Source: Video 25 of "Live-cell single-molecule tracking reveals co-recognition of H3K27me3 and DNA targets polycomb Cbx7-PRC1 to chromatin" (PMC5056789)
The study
The authors follow individual Cbx proteins, subunits of the Polycomb complex PRC1, in the nuclei of living mouse embryonic stem cells, and use mutant proteins and knockout cells to ask what brings them to chromatin.

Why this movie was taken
It is one of a set comparing versions of Cbx7. Here wild-type (PGK12.1) cells, which keep their own Cbx7, stably carry HaloTag-Cbx7ΔCD, a Cbx7 without amino acids 1–62, which include the chromodomain, the part thought to bind the histone mark H3K27me3. It is expressed at a low basal level, without doxycycline. HaloTag is labelled sparsely with the dye JF549, so small bright spots are meant to be single labelled molecules; green is a display colour. Inclined (HILO) illumination, one panel, a 2D view of 3D motion. 30 ms per frame without gaps, clock 0 to 14970 ms, scale bar 2 µm. The dye can bleach, and molecules can leave the focal plane.

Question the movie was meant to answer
How do single Cbx7 molecules without the chromodomain move in the nucleus, and what share behave as chromatin-bound, slowly diffusing or freely diffusing?

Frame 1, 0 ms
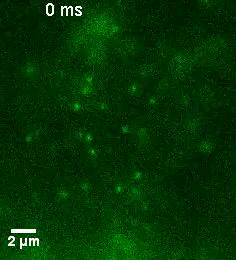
Cbx7 normally helps hold developmental genes silent in mouse embryonic stem cells as a subunit of PRC1. From other work, its chromodomain recognises H3K27me3, the mark deposited by PRC2, and works with a neighbouring AT-hook-like segment as one DNA-binding unit (PMC5621756), while the C-terminal Pc box binds Ring1b, which links Cbx7 to the rest of PRC1. Cbx7ΔCD keeps the AT-hook-like segment and the Pc box, so it could still enter PRC1 and reach chromatin indirectly, but its DNA contact may be weakened along with mark reading. The cells' own, unlabelled Cbx7 is also present and may compete for partners and sites. The experiment asks how much stable binding survives.

At this first instant, roughly twenty labelled molecules are distinguishable. They spread over about 14 µm, wider than the 8–10 µm occupied by molecules in this study's H2A and full-length Cbx7 movies, so they may belong to more than one nucleus; no marker shows a boundary. Several form compact spots, as expected for molecules that barely moved during the 30 ms exposure, so they are candidates for chromatin binding or slow diffusion. Others are dimmer and spread out, consistent with faster motion or a position out of focus. The broad hazes probably come from out-of-focus fluorescence. A single frame cannot separate bound from mobile molecules; that depends on whether each spot stays put in the following frames.

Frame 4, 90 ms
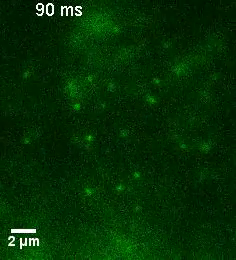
Cbx7ΔCD splits into molecules that stay put and molecules that wander or vanish, so loss of the chromodomain has not abolished confinement on this short timescale. About eight compact spots, including the bright one at upper left of the central group and a pair well below it, hold position to within roughly 0.1 µm through all four exposures. A freely diffusing nuclear protein would typically travel several tenths of a micrometre or more in one 30 ms exposure, so these are probably chromatin-associated, perhaps through Ring1b/PRC1 or direct DNA contact; 90 ms cannot distinguish stable from transient binding.

A few others drift about 0.2–0.5 µm over the interval, as slow diffusion would produce. Several last only one to three frames: one beside a fixed molecule is gone by 60 ms, another blurs before disappearing. Release, leaving focus or bleaching could each explain these losses. New spots also appear, consistent with molecules entering focus or slowing down.

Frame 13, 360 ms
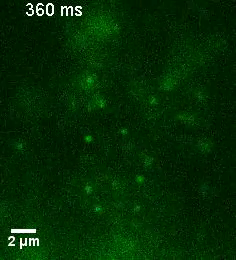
Some Cbx7ΔCD molecules remain confined for roughly a third of a second, so chromatin association without the chromodomain probably outlasts brief collisions. The bright central molecule stays within about 0.15 µm of its starting place, and several others hold almost as tightly, including one about 4.6 µm directly above it in a hazy patch, one at the right edge and a dim one far below. Ring1b/PRC1 or DNA contacts could tether them, with small shifts reflecting chromatin motion and localisation error.

Retention is not universal. The bright upper-left molecule is last seen at 210 ms and is gone by 240 ms, still compact and bright until then; bleaching, release or leaving focus could explain that. Another molecule appears low in the field by 240 ms and stays put through 360 ms, consistent with fresh binding.

Between these extremes, the right-hand neighbour of the central molecule wanders about half a micrometre and returns, suggesting slow or loosely confined motion. Single-exposure spots and a micrometre-scale smear at 300 ms probably report fast diffusion.

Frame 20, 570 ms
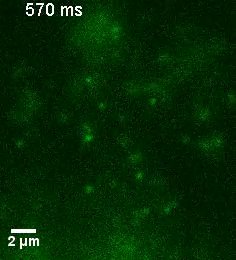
Chromodomain-less Cbx7 still includes molecules held for more than half a second, so H3K27me3 reading is not required for confinement on this timescale. The bright central molecule has stayed near its starting point since the movie began, as have the molecule directly above it and a less sharp one at the right edge. Over this interval, several others, including the one at the far left, keep to within about 0.2 µm, as expected if Ring1b/PRC1 or DNA contacts tether them. The molecule at lower centre shifts about 0.3 µm by 420 ms, then settles, which could be local chromatin motion or a brief loosening of its contact.

The central molecule's wandering right-hand neighbour is last seen at 450 ms and a stationary low molecule at 420 ms; both are missing by 480 ms, and release, bleaching or defocus remain possible. Mobile molecules keep passing through: a bright spot appears at 510 ms beside the held right-edge molecule, and blurred signal flanks the central molecule at 540 and 570 ms, probably a second molecule moving nearby.

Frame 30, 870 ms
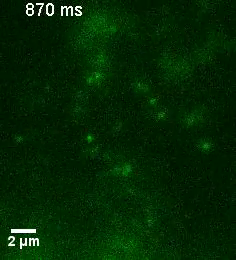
Chromodomain-less Cbx7 molecules both keep and lose confinement here, suggesting that contacts made without H3K27me3 reading can be long-lived but are reversible. The bright central molecule has now stayed close to its starting point for 870 ms, and so has the compact molecule above and to its right; Ring1b/PRC1 or DNA contacts probably hold both. The molecule at the right edge has also kept its place, within about 0.15 µm, for all 870 ms. A second molecule streaks past it around 510–600 ms, and by 660 ms the fixed one stands alone again and sharpens, so this is passing traffic beside a held molecule rather than a new capture.

The molecule low on the left, confined earlier, shifts about 0.8 µm rightward between 570 and 660 ms, pauses near there at 720 ms, then dims and is lost by 810 ms. That looks like release into slow diffusion, perhaps with brief re-contact.

The lower-centre molecule holds through 810 ms, dims at 840 ms and is gone at 870 ms. A blurred spot about 1 µm away is probably another molecule, because one already lay that close at 810 ms while the first was still in place. Release, bleaching and defocus remain possible.

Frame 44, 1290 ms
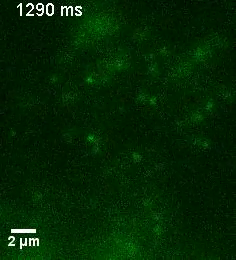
The chromodomain-less Cbx7 population now spans firm retention to rapid movement, as expected if contacts such as Ring1b/PRC1 or DNA binding differ in lifetime. The bright central molecule stays within about 0.1 µm, extending its confinement to roughly 1.3 s, and the compact molecule above and to its right is equally steady over the same time. The right-edge molecule, also in place since the start, is sharpest near 1140 ms, then dims and spreads but remains at its site at 1290 ms, perhaps moving slightly out of focus.

Others move on an intermediate timescale. The far-left molecule shifts about 0.6 µm by 930 ms, then wanders locally, so its earlier confinement was not lasting. A fainter molecule drifts nearly 1 µm toward the steady one at upper right, mostly between 930 and 1020 ms, suggesting slow diffusion with pauses.

In the lower centre, a compact spot keeps its place from 1080 to 1140 ms but has gone from it by 1230 ms, consistent with a brief contact. The spot about 1.5 µm away at 1290 ms could be the same molecule or another.

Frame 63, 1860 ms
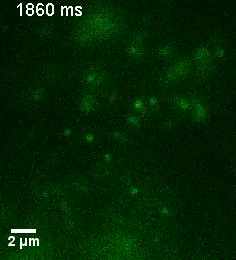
Chromodomain-less Cbx7 still holds some sites for well over a second while most visible molecules turn over around them. The central molecule has stayed near its starting point for 1.86 s, and the steady one to its upper right shifts by less than about 0.1 µm throughout this interval. A third, directly above the central molecule, has also kept its place since the start, though it dims. Ring1b/PRC1 or DNA contacts probably tether them. A new faint molecule appears abruptly low on the left at about 1590 ms and stays in place through 1860 ms, consistent with fresh binding or a dye switching on.

The steady upper-right molecule's neighbour behaves differently: it shifts about 0.6 µm overall and becomes compact and brighter from 1560 ms. Because the steady one does not follow, nuclear drift cannot explain this; slow, loosely confined motion with pauses, plus movement into focus, fits better.

The right-edge molecule is last seen at 1380 ms, ending about 1.4 s at one site through release, bleaching or defocus. Bright spots near the central molecule at 1380 and 1680 ms are each missing 90 ms later, suggesting rapid diffusion or very brief contacts. Several compact spots newly present at 1860 ms cannot yet be called bound.

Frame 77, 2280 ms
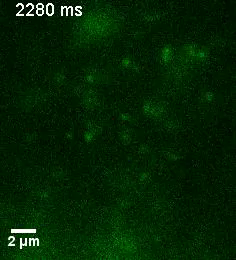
Chromodomain-less Cbx7 is still held at a few sites, while other contacts loosen or end within fractions of a second. The central molecule stays within about 0.1 µm, extending its confinement to 2.28 s, and the one directly above it and the faint one low on the left are similarly steady. All need a durable anchor, probably Ring1b/PRC1 or DNA.

Of the pair to the upper right, the right-hand member is last seen in place at 1980 ms, after about 2 s at one site. A spot about 1 µm away at 2040–2100 ms could be that molecule released or another arriving as it bleached or defocused. The left-hand one barely moves until 2010 ms, then wanders about 0.3–0.4 µm by 2220 ms, and a weak patch about 0.5 µm farther on at 2280 ms could be the same molecule loosening further.

Two compact molecules first noted at 1860 ms in the lower part of the field now look transient. One holds position through 2010 ms but is missing by 2070 ms. The other is last in place at 1920 ms; a spot about 1.3 µm away from 1980 ms drifts a few tenths of a micrometre and is lost by 2130 ms. That could be a hop, or replacement by a second molecule.

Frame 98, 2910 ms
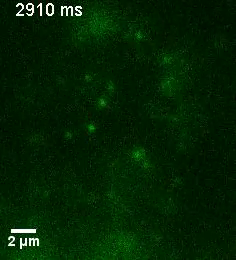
Chromodomain-less Cbx7 loses its brightest long-held molecule, though not clearly by release. The central molecule keeps its place through 2400 ms, dims slightly in its last few exposures and is gone at 2430 ms. In that same exposure a compact spot of similar brightness stands about 1.5 µm away. A blurred patch already lay near that second position at 2370 and 2400 ms, while the central molecule was still bright. So the newcomer is probably a different molecule coming into focus or being captured, and the central one probably bleached, defocused or left; a single 1.5 µm hop would also need fast rather than slow motion.

The newcomer stays within about 0.15 µm until 2640 ms, shifts about 0.7 µm by 2730 ms, settles until 2820 ms, then moves on by another 0.5 µm, as expected for short contacts separated by slow steps. A dimmer molecule just left of the vacated site barely moves for all 630 ms, so nuclear drift is not responsible. One toward the upper right also holds within about 0.1 µm from 2400 to 2820 ms. The site directly above the vacated one blinks out at 2580–2610 ms and is back in place at 2640 ms, which favours blinking or brief defocus over loss and rebinding.

Near the displaced spot, a smear at 2820 ms gives way to two separate spots at 2910 ms, possibly mobile molecules slowing.

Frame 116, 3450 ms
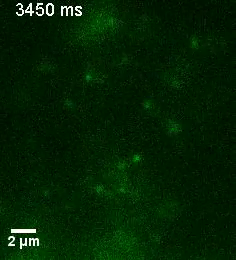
Chromodomain-less Cbx7 again shows a range of holding strengths. The molecule directly above the vacated central site, called upper-left from here, and the dim one low on the left both stay within about 0.1 µm for all 540 ms, even as blurred signal passes beside the upper one. The upper-left site has now been occupied almost without a break since the movie began, about 3.4 s, and the low-left one for about 1.9 s. Ring1b/PRC1 or DNA contacts probably tether them. A bright lower-centre molecule keeps to one neighbourhood but shifts 0.2–0.5 µm between successive views from 3000 ms, suggesting loosely confined or slow motion.

Other contacts end. The compact bright molecule left of centre returns to its place after an excursion of about 0.3–0.4 µm around 2970–3060 ms, dims, is last seen at 3240 ms and is gone by 3270 ms, through release, bleaching or defocus. Above it, another site is empty at 3000 and 3090 ms, reoccupied at the same position at 3180 and 3270 ms, then empty again; refocusing, dye blinking or repeat binding could explain this.

Near the top, a smear at 3180 ms becomes a compact, bright spot by 3360 ms but is lost by 3450 ms, consistent with brief capture. A streak at 3090 ms probably reports fast diffusion.

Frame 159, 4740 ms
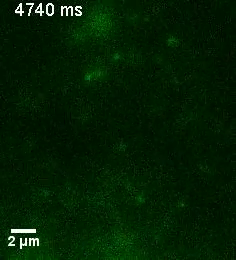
Chromodomain-less Cbx7 still keeps a small, firmly held fraction while most other visible molecules turn over. The upper-left molecule stays within about 0.1 µm for the whole 1.29 s; its site has now been occupied for about 4.7 s, with only a 60 ms gap, so it has outlasted the central molecule about twofold. Ring1b/PRC1 or DNA probably provides a durable anchor even without H3K27me3 reading. The dim low-left molecule is present in nearly every exposure, about 3.1 s in all, and a faint one toward the upper right keeps within about 0.3 µm until about 4.7 s.

The bright lower-centre molecule dims in its neighbourhood from about 3660 ms and is lost after about 3840 ms, so defocus or bleaching fits as well as release. The compact spot up to 1.8 µm away is a different molecule: it already sat beside the first at 3480 ms, held there until about 3630 ms, then moved off in steps of a few tenths of a micrometre and was gone by 3870 ms. That looks like a brief contact followed by slow diffusion. At lower right, one molecule settles by about 4440 ms and holds through 4740 ms, consistent with new binding, while its neighbour shifts about 0.5 µm after 4530 ms. The smear beside the upper-left molecule at 4740 ms is probably a second, mobile molecule.

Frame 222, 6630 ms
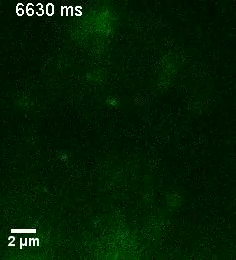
Chromodomain-less Cbx7 still supports very long-lived sites. The upper-left site remains occupied in every exposure through 6630 ms, within about 0.2 µm, so signal has now sat there for about 6.6 s. It roughly halves in brightness between about 5.4 and 5.8 s and looks diffuse in single exposures such as 6630 ms, when mobile fluorescence overlaps it, but it is present just before and after; focus change or loss of one of two dyes could explain the dimming. The dim low-left site also persists, now for about 5 s. Both sites creep slowly upward by about 0.2 µm, which fits slow movement of the cells or stage rather than of individual molecules. Holding this long is consistent with a Ring1b/PRC1 or DNA anchor, but replacement at a preferred site or a fluorescent contaminant is also possible.

Below the upper-left molecule, a bright spot first seen at about 4950 ms can be followed almost continuously to about 6.1 s. It wanders through roughly 1.5 µm, mostly in steps of 0.1–0.2 µm per exposure, and from about 5.8 s keeps to a patch about 0.4 µm across, so slow, loosely confined diffusion fits better than firm binding. It is gone by 6210 ms. The lower-right molecule dims and spreads at 5040 ms but recurs at its place until about 5.3 s, then drifts, so its contact lasted about 0.9 s.

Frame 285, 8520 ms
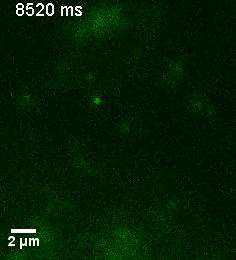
Chromodomain-less Cbx7 stays at a few fixed places while brighter molecules come and go around them. The upper-left site is occupied in essentially every exposure through 8520 ms, though at less than half its earlier brightness, and the dim low-left site likewise. Signal has now sat there for about 8.5 and 6.9 s. Such persistence fits one durable anchor at each, through Ring1b/PRC1 or DNA, but both are fainter than most held molecules here, so an out-of-focus molecule or a fluorescent contaminant cannot be excluded. At lower right, faint signal switches between two positions about 0.4–0.5 µm apart, and both are lit at once around 7.1–7.2 s, so these are probably two neighbouring molecules rather than one drifting with chromatin. From about 7.5 s the lower one dominates.

Just below the upper-left molecule, a bright one absent at 7890 ms is compact from about 8010 ms and stays within about 0.1 µm through 8520 ms, consistent with fresh binding through Ring1b/PRC1 or DNA. By contrast, two molecules bright at 6960 ms are gone by 7260 ms, through movement, bleaching or defocus.

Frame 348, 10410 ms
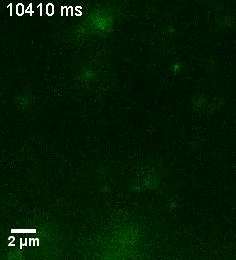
Chromodomain-less Cbx7 keeps a few sites occupied while most labelled molecules explore or leave. The site toward the upper right sharpens from a diffuse patch into a compact spot by 8820 ms and stays within about 0.1 µm through 10410 ms, probably a molecule held by Ring1b/PRC1 or DNA that moved into better focus. A second spot about 1 µm from it at 9150 ms is gone by 9480 ms. The upper-left site also persists, shifting about 0.2 µm and ending diffuse, while the faint lower-right site barely moves.

The low-left site ends here: after about 8.1 s at nearly constant faint brightness, its signal drops to background between one exposure and the next just after 9660 ms. Such an all-or-none loss fits a single dye that bleached or a single molecule that left, and makes a permanent contaminant unlikely at that place.

The fresh binding below the upper-left molecule was short: the bright spot lasts until about 8760 ms, roughly 0.8 s in all, and only a much dimmer one about 0.4 µm away remains until about 9.4 s. Lower down, one molecule holds from about 9.1 to 9480 ms, then is lost through release, bleaching or defocus. Visible molecules increase around 9480 ms before thinning again, so unbleached molecules still enter focus or slow down.

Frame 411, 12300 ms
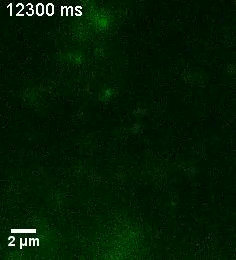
Chromodomain-less Cbx7 holds one site for about 3.2 s before the signal ends, so durable anchoring without H3K27me3 reading remains possible but is not shown to be permanent. The molecule toward the upper right stays within about 0.1 µm through 12000 ms and is gone by 12300 ms. That loss makes a permanently fluorescent contaminant less likely at this site, but bleaching, release and defocus all fit. The upper-left site fades to a diffuse patch by 12000 ms and is no longer distinct at 12300 ms, whereas the faint lower-right site still recurs in place.

Other molecules move or engage briefly. A bright neighbour above the upper-right site shifts about 0.3 µm between 11340 and 11670 ms, then is missing by 12000 ms. Nearer the centre, single spots lie 1–1.5 µm apart in successive views from 11340 ms; one slowly diffusing molecule or several replacing one another could explain them. The number of visible molecules rises around 11340 ms, so bleaching has not exhausted the labelled pool.

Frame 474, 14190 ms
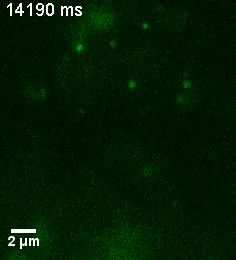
Chromodomain-less Cbx7 can pause briefly and then resume its search. Right of the central group, a molecule followed from 13560 ms moves by tenths of a micrometre per exposure, becomes compact and bright at 13770 ms and stays within about 0.2 µm until 13980 ms, most tightly from 13830 ms. It then moves away, dimming as it goes, and by 14100 ms lies about 1.5 µm off. A spot back near the original place at 14160–14190 ms is the same molecule returning or another arriving. So the contact lasted only about 0.2 s, and the likeness of the 13860 and 14190 ms views hides a departure; a Ring1b/PRC1 or DNA encounter of this length fits transient binding better than stable capture.

Most other contacts or pauses are also short. Two bright molecules at 12600 ms, one near the centre and one far to the upper right, are gone from their sites by 12930 ms. Toward the upper left, successive bright spots from 13560 ms lie about 1.4 and 1.9 µm apart, suggesting mobile molecules. The faint lower-right site recurs within about 0.2 µm, so a fixed contaminant remains possible there. Several compact spots visible at 14190 ms show that unbleached molecules still enter focus or slow down.

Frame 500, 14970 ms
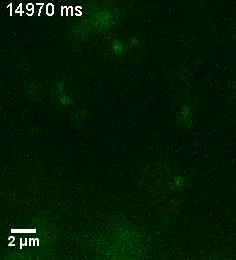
Chromodomain-less Cbx7 ends the movie as it began, with some molecules confined while others explore. The clearest confinement is low on the right: a spot there moves about 0.3–0.9 µm between exposures from 14340 to 14460 ms, is back near its last position by 14490 ms, then stays within about 0.1 µm through 14970 ms, present in nearly every exposure. If this is one molecule, diffusion into a Ring1b/PRC1 or DNA contact lasting about half a second fits. The fainter recurring site nearly 2 µm below brightens briefly at 14310 ms without moving, so a tethered molecule or a contaminant both remain possible.

The spot right of the central group, seen at 14190 ms, is gone by 14250 ms, so its contact was brief, or the dye bleached or defocused. Below the centre, another spot moves about 0.7 and then 0.4 µm between views and dims, suggesting slow diffusion. Most others keep no fixed place.

Overall, removing H3K27me3 reading leaves some second-scale confinement, but the bound, slow and free shares need track analysis and comparison with full-length Cbx7.

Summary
Cbx7 normally joins PRC1 and helps keep developmental genes silent. Cbx7ΔCD cannot read H3K27me3 through its own chromodomain but should keep its AT-hook-like segment and Ring1b-binding Pc box, so it probably searches by diffusion and pauses through those contacts. Because chromodomain and AT-hook-like segment work as one DNA-binding unit (PMC5621756), DNA contact may be weakened too. At 0 ms, about twenty labelled molecules are visible, spread widely enough that the field probably holds more than one nucleus, and by 90 ms they separate into stationary, wandering and disappearing ones. A few are held for seconds: a right-edge molecule for 1.4 s, one toward the upper right for 2.0 s, a central one for 2.4 s, a later upper-right one for at least 3.2 s (8.8–12.0 s), a faint low-left one for 8.1 s (1.59–9.66 s), and an upper-left site from the first exposure to about 12 s. The central molecule vanishes at 2430 ms while a blurred second molecule is already arriving about 1.5 µm away, so its end is probably bleaching, defocus or departure, not a visible hop. Most other molecules move or turn over within fractions of a second. Fewer are visible late, yet brief contacts of about 0.2 s (13.8 s) and 0.5 s (14.5 s) still occur.

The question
The movie answers this partly. Cbx7ΔCD molecules show three behaviours: confinement within about 0.1–0.2 µm (central molecule, 0–2400 ms), shifts of a few tenths of a micrometre over tens to hundreds of milliseconds (low-left molecule, 570–660 ms; a bright one, 4.95–6.1 s), and smears or single-exposure spots that suggest free diffusion (300, 3090 ms). As a rough guide, about 31% of compact spots here reappear within 0.15 µm in the next exposure, against 52% for full-length Cbx7, 72% for H2A and 29% for Cbx7 lacking both chromodomain and AT-hook-like segment. The share of spot time in stationary runs longer than 0.3 s is 28, 47, 87 and 23%. So less is held than with the full protein, but some holding survives. These are one cell each, spot density and brightness differ, and fast molecules blur out of the count, so they are not bound fractions; the freely diffusing HaloTag-NLS movie gave too few compact spots to set a baseline. Related single-molecule work found about 27% of full-length Cbx7 transiently and 13% stably bound (PMC5970213), and 18% of endogenous Cbx7 bound (PMC7873255). The shares for ΔCD need fitted displacement distributions over many cells.

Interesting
First, the upper-left site keeps signal from 0 to about 12 s with only a 60 ms gap near 2.6 s, and the low-left one appears and vanishes in single steps 8.1 s apart. Both, with the recurring lower-right site, are or become fainter than most held molecules. A durable PRC1 anchor could explain them, as could replacement at a preferred site, out-of-focus molecules, or stuck dye outside a nucleus; few mobile molecules pass near the low-left one. I have high confidence in the persistence and low confidence in its cause. Labelling the nucleus and Ring1b in other channels, with 3D tracking, would test it.

Second, confinement times range from about 0.2 s to several seconds, suggesting more than one kind of contact. Published Cbx7 residence times resemble PRC2's classes of about 0.9 and 10 s (PMC5970213). I have moderate confidence in the range but low confidence in separate classes, because bleaching and defocus shorten tracks. Time-lapse dwell times with bleaching correction, adding mutations of the Pc box or the DNA-contacting segment, would separate them.

Third, some molecules move before being held, most clearly at 14.34–14.97 s, and one pauses for only about 0.2 s before moving on and perhaps returning (13.56–14.19 s). Slow motion could be an intermediate search state, such as weak DNA sampling or diffusion within a large PRC1 assembly. I have low confidence, since replacement is possible. State-transition analysis of continuous 30 ms tracks, repeated in Ring1b-deficient cells, would test this.

